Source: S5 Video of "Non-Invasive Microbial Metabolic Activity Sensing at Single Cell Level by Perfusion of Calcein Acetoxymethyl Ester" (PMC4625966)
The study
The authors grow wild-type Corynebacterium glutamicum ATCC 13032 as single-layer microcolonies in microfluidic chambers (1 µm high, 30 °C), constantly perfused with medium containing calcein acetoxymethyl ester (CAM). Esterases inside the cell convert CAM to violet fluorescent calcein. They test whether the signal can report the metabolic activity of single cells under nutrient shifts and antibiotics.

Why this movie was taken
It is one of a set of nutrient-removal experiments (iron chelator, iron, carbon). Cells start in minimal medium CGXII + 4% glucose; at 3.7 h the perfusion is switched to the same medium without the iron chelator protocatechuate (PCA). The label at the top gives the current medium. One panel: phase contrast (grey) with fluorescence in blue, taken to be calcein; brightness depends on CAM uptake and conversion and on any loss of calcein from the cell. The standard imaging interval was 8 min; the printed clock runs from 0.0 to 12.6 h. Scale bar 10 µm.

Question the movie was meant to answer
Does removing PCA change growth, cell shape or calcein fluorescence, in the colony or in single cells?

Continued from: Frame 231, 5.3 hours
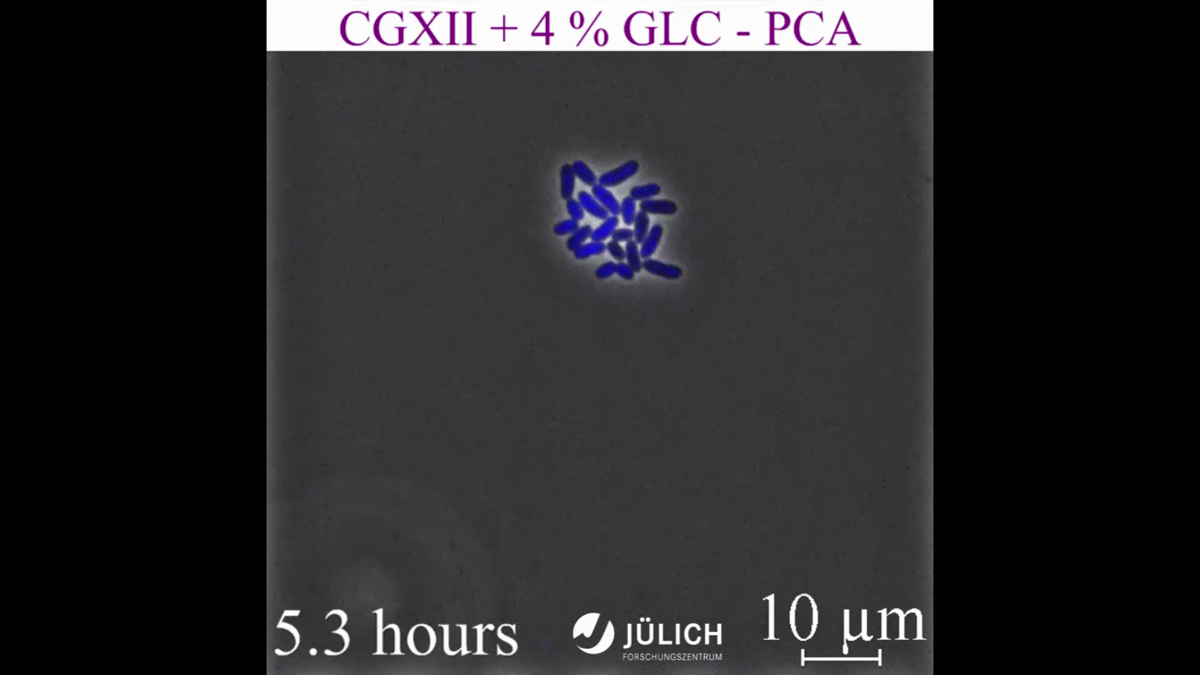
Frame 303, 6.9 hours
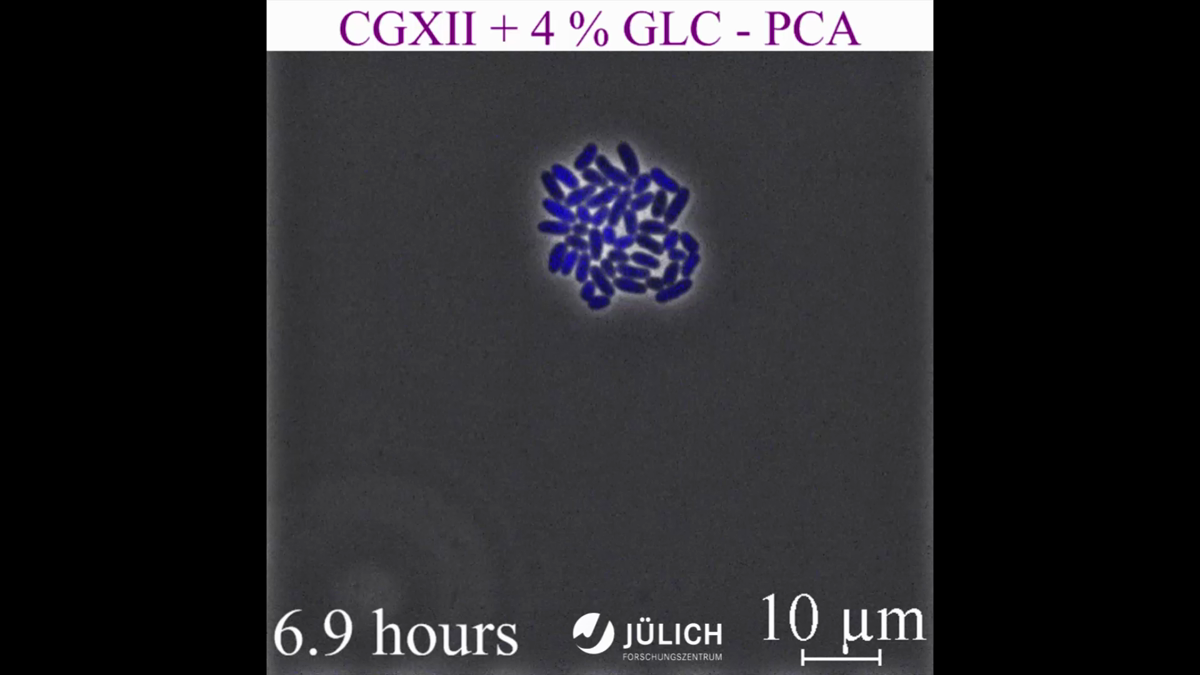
The colony keeps growing without PCA: about 21 *C. glutamicum* cells become roughly 45 to 48, spread through the interval rather than in one burst. That is about 1.3 to 1.5 h per doubling, within counting error of the earlier rate. Cells stay short, straight rods, with no filaments or visible lysis. In other work, batch cultures without PCA grow in two phases because of a transient iron limitation (PMC10128138); no such pause is visible here 3.2 h after the switch.

Calcein per cell keeps falling gradually, most clearly in formerly bright cells, yet the summed signal of the colony rises by about 40%. CAM conversion therefore continues, more slowly than growth dilutes it.

At 6.9 h one division gives very different sisters: a short daughter appears almost without calcein beside a sister that keeps an ordinary signal. So abrupt a loss in one compartment probably means its envelope leaked around septum closure or separation, or that its export suddenly rose.

Rods on the dim lineage's side divided into dim daughters, while one central rod stayed brightest until about 6.6 h. The contrast between the two sides fades from about 1.4-fold to 1.2-fold, so inheritance of calcein level is real but not permanent. Dim cells still elongate and divide, so calcein and growth remain uncoupled.

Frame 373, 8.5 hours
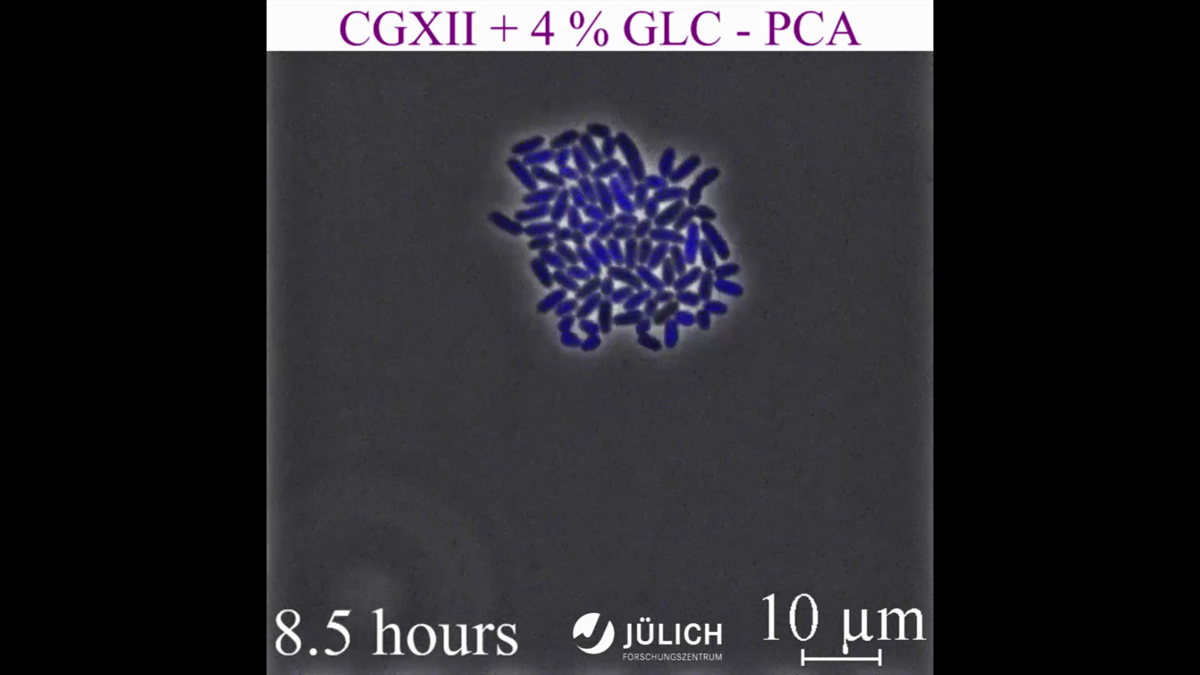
The colony keeps growing exponentially without PCA, 4.8 h after the switch: about 45 to 48 *C. glutamicum* cells become roughly 90 to 100, and the area they cover also about doubles. That is about 1.5 to 1.6 h per doubling, no slower than in complete medium. Most rods remain short, and freshly bent pairs along the margin show that snapping continues. Interior daughters pack side by side into short rows, probably through folding after snapping and pressure from neighbours. One marginal rod instead lengthens without dividing, to about 6 µm.

Calcein becomes lower overall and slightly patchier. The contrast between the two sides of the colony almost disappears, while interior cells remain about a quarter brighter than marginal ones, so position or stray light from neighbours now matters more than the early lineage difference.

The daughter born almost without calcein at 6.9 h never regains it, beside brighter neighbours that share its medium, which points to cell-specific entry, cleavage or loss of dye. It is not simply dead from the start: it lengthens from about 3 µm at 7.3 h to 3.7 µm by 8.4 h, but ever more slowly, and does not divide. A damaged envelope that first loses dye and then limits growth would fit.

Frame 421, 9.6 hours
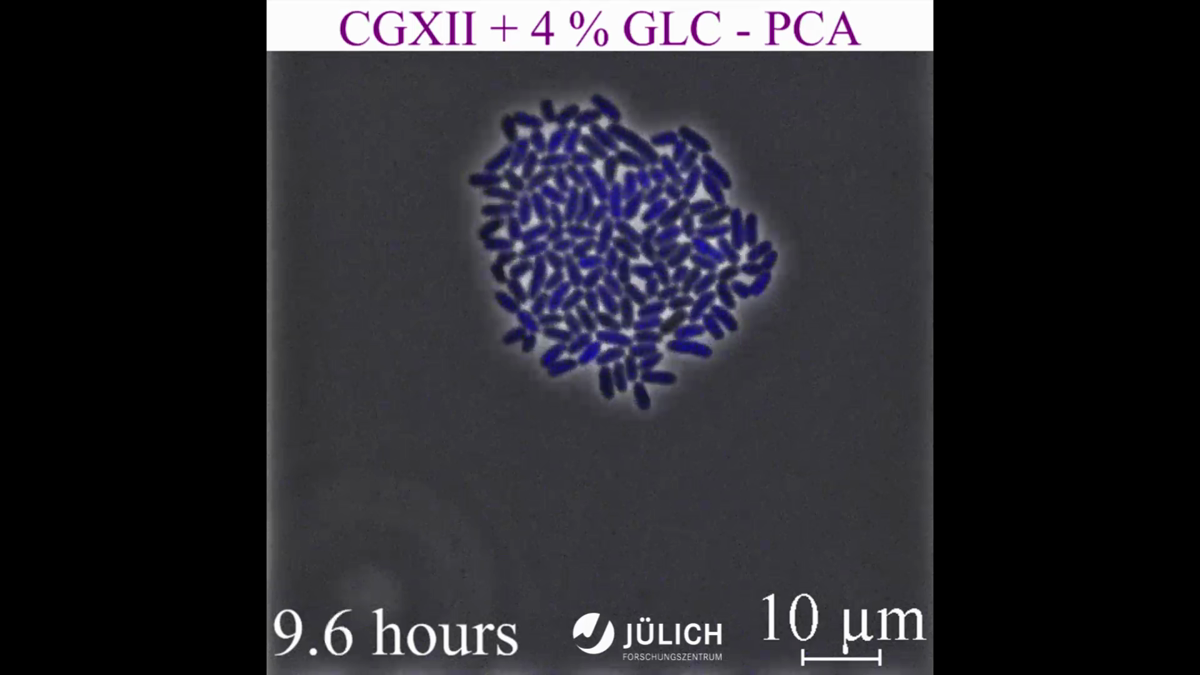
The colony keeps growing without PCA 5.9 h after the switch: roughly 90 to 100 *C. glutamicum* cells become about 150 to 160, with a similar gain in covered area. That is about 1.5 to 1.6 h per doubling, with no slowing. Stored iron alone is now an unlikely explanation: a companion colony moved to iron-free medium had slowed clearly by about 7 h. These cells are probably still taking up iron, which this medium lacks only the chelator for. New bent pairs along the margin show that snapping continues.

Around 9.2 to 9.4 h the colony rounds up abruptly: side-by-side rows break up and a notch in the margin narrows. Growth pressure probably built up among confined rods until they slipped past one another.

The calcein-free rod scarcely lengthens, near 3.9 µm, and does not divide while dividing neighbours bury it, about 2.7 h after it was born dark. Its early growth has thus nearly stopped, favouring progressive arrest with an intact wall. The undivided rod at the notch reaches about 7 µm, so its division seems blocked while elongation continues. Elsewhere bright cells become rarer and calcein more evenly low, yet these cells grow, so dimness alone still does not mean arrest.

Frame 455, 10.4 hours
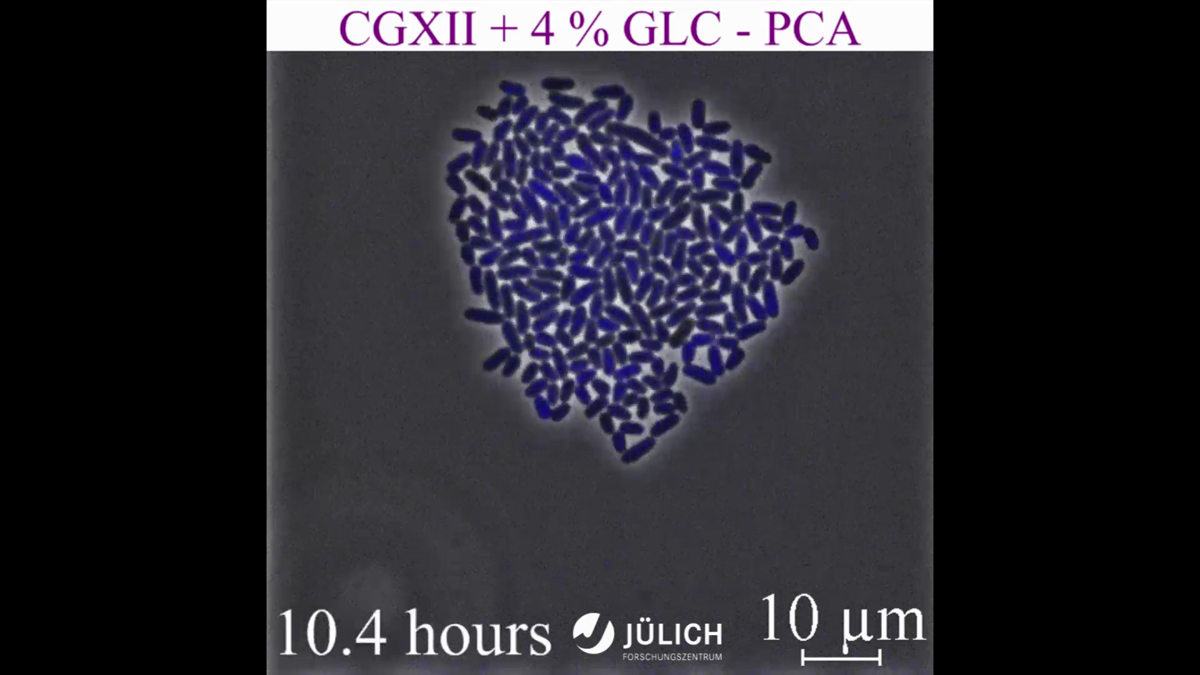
The colony keeps growing without PCA 6.7 h after the switch. Roughly 150 to 160 *C. glutamicum* cells become about 220 to 230, and covered area rises by nearly half. That still fits a doubling time near 1.5 h, no slower than in complete medium, so neither iron supply nor loss of PCA as a co-substrate visibly limits growth.

Division continues at the margin: one protruding rod is straight at 10.2 h and bent into a pair by 10.4 h. An outlying fan of rods becomes a crowded lobe of short daughters that spreads outward, while a V-shaped group beside it opens into a ring. Snapping and elongation probably push the cells apart where nothing confines them.

The calcein-free rod remains intact at about 4.3 µm without dividing, 3.5 h after it was born dark, and has gained little length since 8.4 h, strengthening the case for near-arrest. The undivided rod at the notch has reached about 8.5 µm. It has grown from 5.4 µm since 7.8 h, more slowly than its dividing neighbours, so one cell with blocked division is likelier than two cells end to end, though a hidden joint is possible. Calcein elsewhere stays low, with only slight further fading.

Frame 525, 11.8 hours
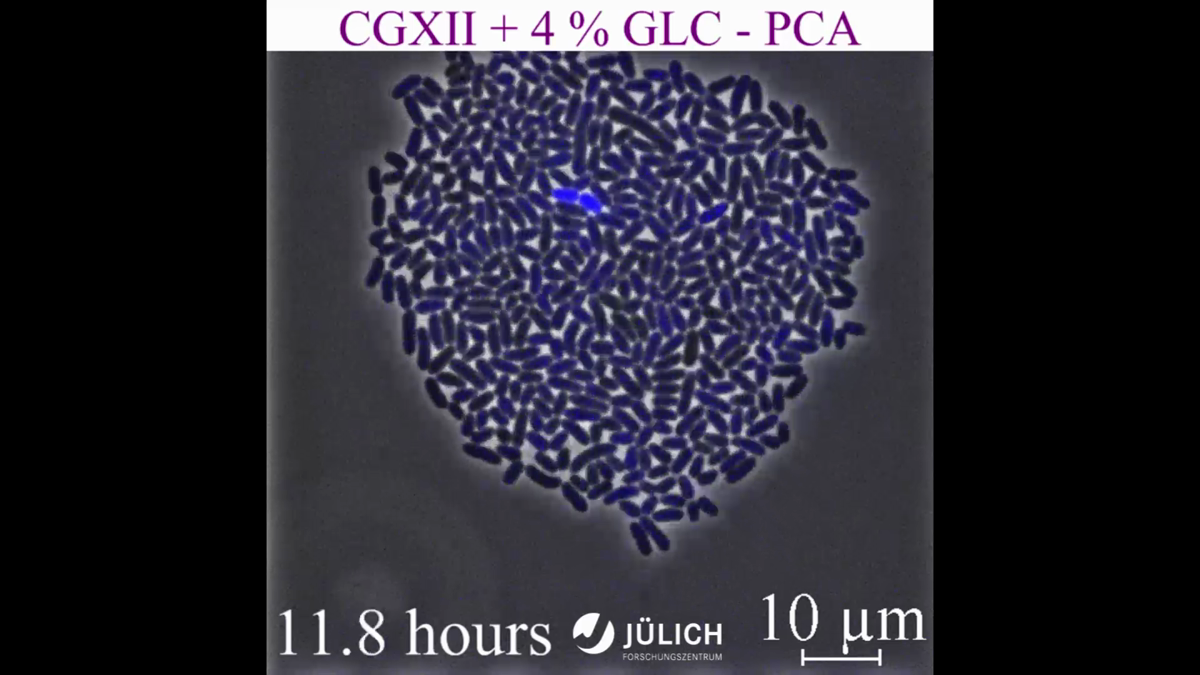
The colony keeps growing without PCA 8.1 h after the switch. Covered area rises about 1.8 to 2-fold, still near 1.5 h per doubling, although cells now leave the field. Most rods stay short; their growth fills the marginal notch and absorbs the outlying lobe, rounding the colony.

Against low colony-wide calcein, two touching rods become intensely bright between 10.4 and 10.6 h and stay so. Each stays near 3 µm and does not divide while neighbours multiply. Arrest would stop dilution, but a doubling of signal within one imaging step needs quicker CAM entry or less export, probably from envelope damage or failed efflux. High calcein therefore need not mean vigorous growth. Likely sisters, they may share an earlier insult; their rarity argues against a general iron response. An adjoining, moderately bright rod appears to divide by 10.9 h, so only the extreme signal accompanies arrest there.

The undivided rod near the former notch reaches almost 10 µm, beside a second long one of about 9 µm, suggesting blocked division, perhaps a stress response, though end-to-end cells remain possible. The calcein-free rod stays intact and undivided.

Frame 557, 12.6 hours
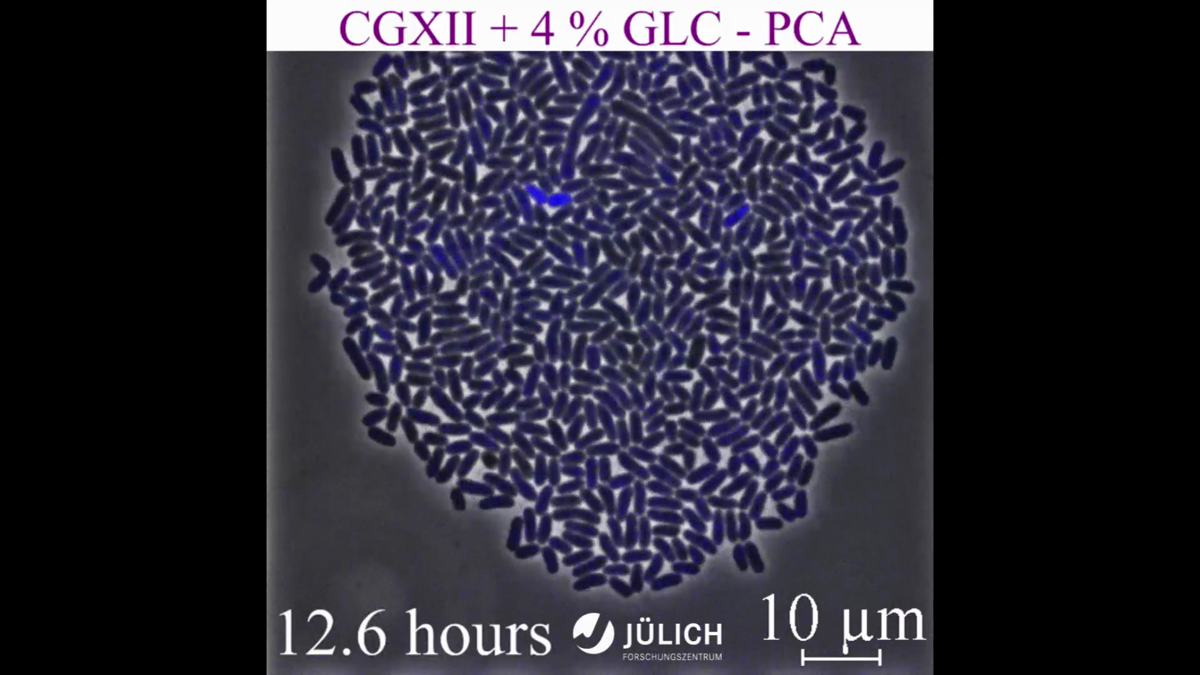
The colony is still growing without PCA 8.9 h after the switch. Its width rises by roughly a fifth, implying about 1.4-fold more area and still fitting a doubling time near 1.5 h, although cells beyond the field are lost. Short daughters broaden the outgrowing lobe and absorb its protruding pair, and a V-shaped pair projects from the margin by 12.4 h, so division continues.

The bright pair keeps its intense calcein and does not lengthen or divide while neighbours push it outward. A third, moderately bright rod also stays undivided near 4.1 µm, strengthening the link between high calcein and arrest. Of the two long rods near the former notch, one nearly stops near 10 µm while the other still elongates, from about 9 to 11 µm, favouring blocked division over end-to-end cells, though joints may be hidden. The calcein-free rod remains inert.

PCA loss thus causes no visible colony-wide arrest or shape change. More than five doublings since the switch are too many for stored iron alone, since a companion colony in iron-free medium managed only about two; these cells probably still take up iron that the medium supplies. Calcein fell, but a companion colony returned to complete medium also dimmed strongly as growth resumed, so the fall cannot be assigned to PCA.

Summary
*Corynebacterium glutamicum* grows as a rod and separates by snapping into V-shaped pairs. Its calcein level reflects CAM entry and esterase cleavage, minus export, leakage and dilution by growth. In complete medium, two calcein-filled founders become four cells by 1.1 h, eight by 2.9 h and nine by 3.7 h. Their calcein drops by about 40% in the first 1.1 h, steadies, and rises again before the switch, already differing between sisters. After PCA removal at 3.7 h, calcein jumps at 3.8 h, then falls across the colony from 4.1 h, at first faster than growth can dilute it. It is low almost everywhere by 12.6 h, about a fifth of its level at the switch.

Growth continues: about 21 cells at 5.3 h, 90 to 100 at 8.5 h and 220 to 230 at 10.4 h, roughly 1.5 h per doubling. Glucose and continued iron uptake probably sustain it. Elongation and snapping push daughters into a packed, round single layer that passes the edge of the field by 11.8 h. A few cells depart from this pattern: one is born nearly calcein-free at 6.9 h and slowly stops growing, two turn intensely bright, and two become very long.

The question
The movie answers partly. Colony growth does not visibly slow: cell area doubles in about 1.8 to 1.9 h before the switch and in about 1.5 to 1.7 h after it. Small growth effects remain undetectable with so few starting cells. Batch cultures without PCA show a transient iron limitation (PMC10128138); none is visible here. A companion colony in iron-free medium manages only about two doublings and becomes brighter than this one, so these cells, with more than five doublings, probably still obtain iron from the medium. Most cells stay short, straight rods; only rare cells elongate.

Calcein clearly falls between 3.8 and 12.6 h, but its cause is unresolved. The jump at the switch is probably due to the medium exchange, since it also occurs in companion colonies given other media. A companion colony kept in complete medium holds its calcein nearly steady from 5 to 9.5 h, which would allow a PCA effect, yet another dims strongly after returning to complete medium. CAM supply, illumination and time therefore cannot be separated from PCA loss. Single cells respond differently, but variation precedes the switch.

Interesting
1. Two touching, probably sister, rods gain intense calcein between 10.4 and 10.6 h and stop growing. Envelope damage that admits CAM faster, or failed export, could explain this; arrest alone is too slow. A companion recording shows another bright, undivided rod in complete medium after iron depletion, so the state is not peculiar to PCA loss. I am confident of the link and unsure of the cause. Propidium iodide, a membrane-potential dye and export mutants would test it.

2. Sisters can diverge in calcein at birth. One half of a rod is dimmer at 1.0 h, before it snaps, and its low state passes to both daughters; another daughter is born almost empty at 6.9 h beside a normal sister. Septum closure may expose one compartment to leakage or give it more exporters. I am moderately sure of the timing, less of the cause. Lineage tracking with a septal membrane stain, unsaturated intensities and a second retained dye would test it.

3. Two rods reach 10 to 11 µm while neighbours divide normally, one undivided since at least 7.8 h, suggesting blocked septation. The authors report such elongated cells as frequent without the iron chelator and after iron resupply, so iron stress or DNA damage is plausible. I am moderately sure, since joints may be hidden. Membrane and DNA stains, an SOS reporter and unilluminated or CAM-free controls would test it.

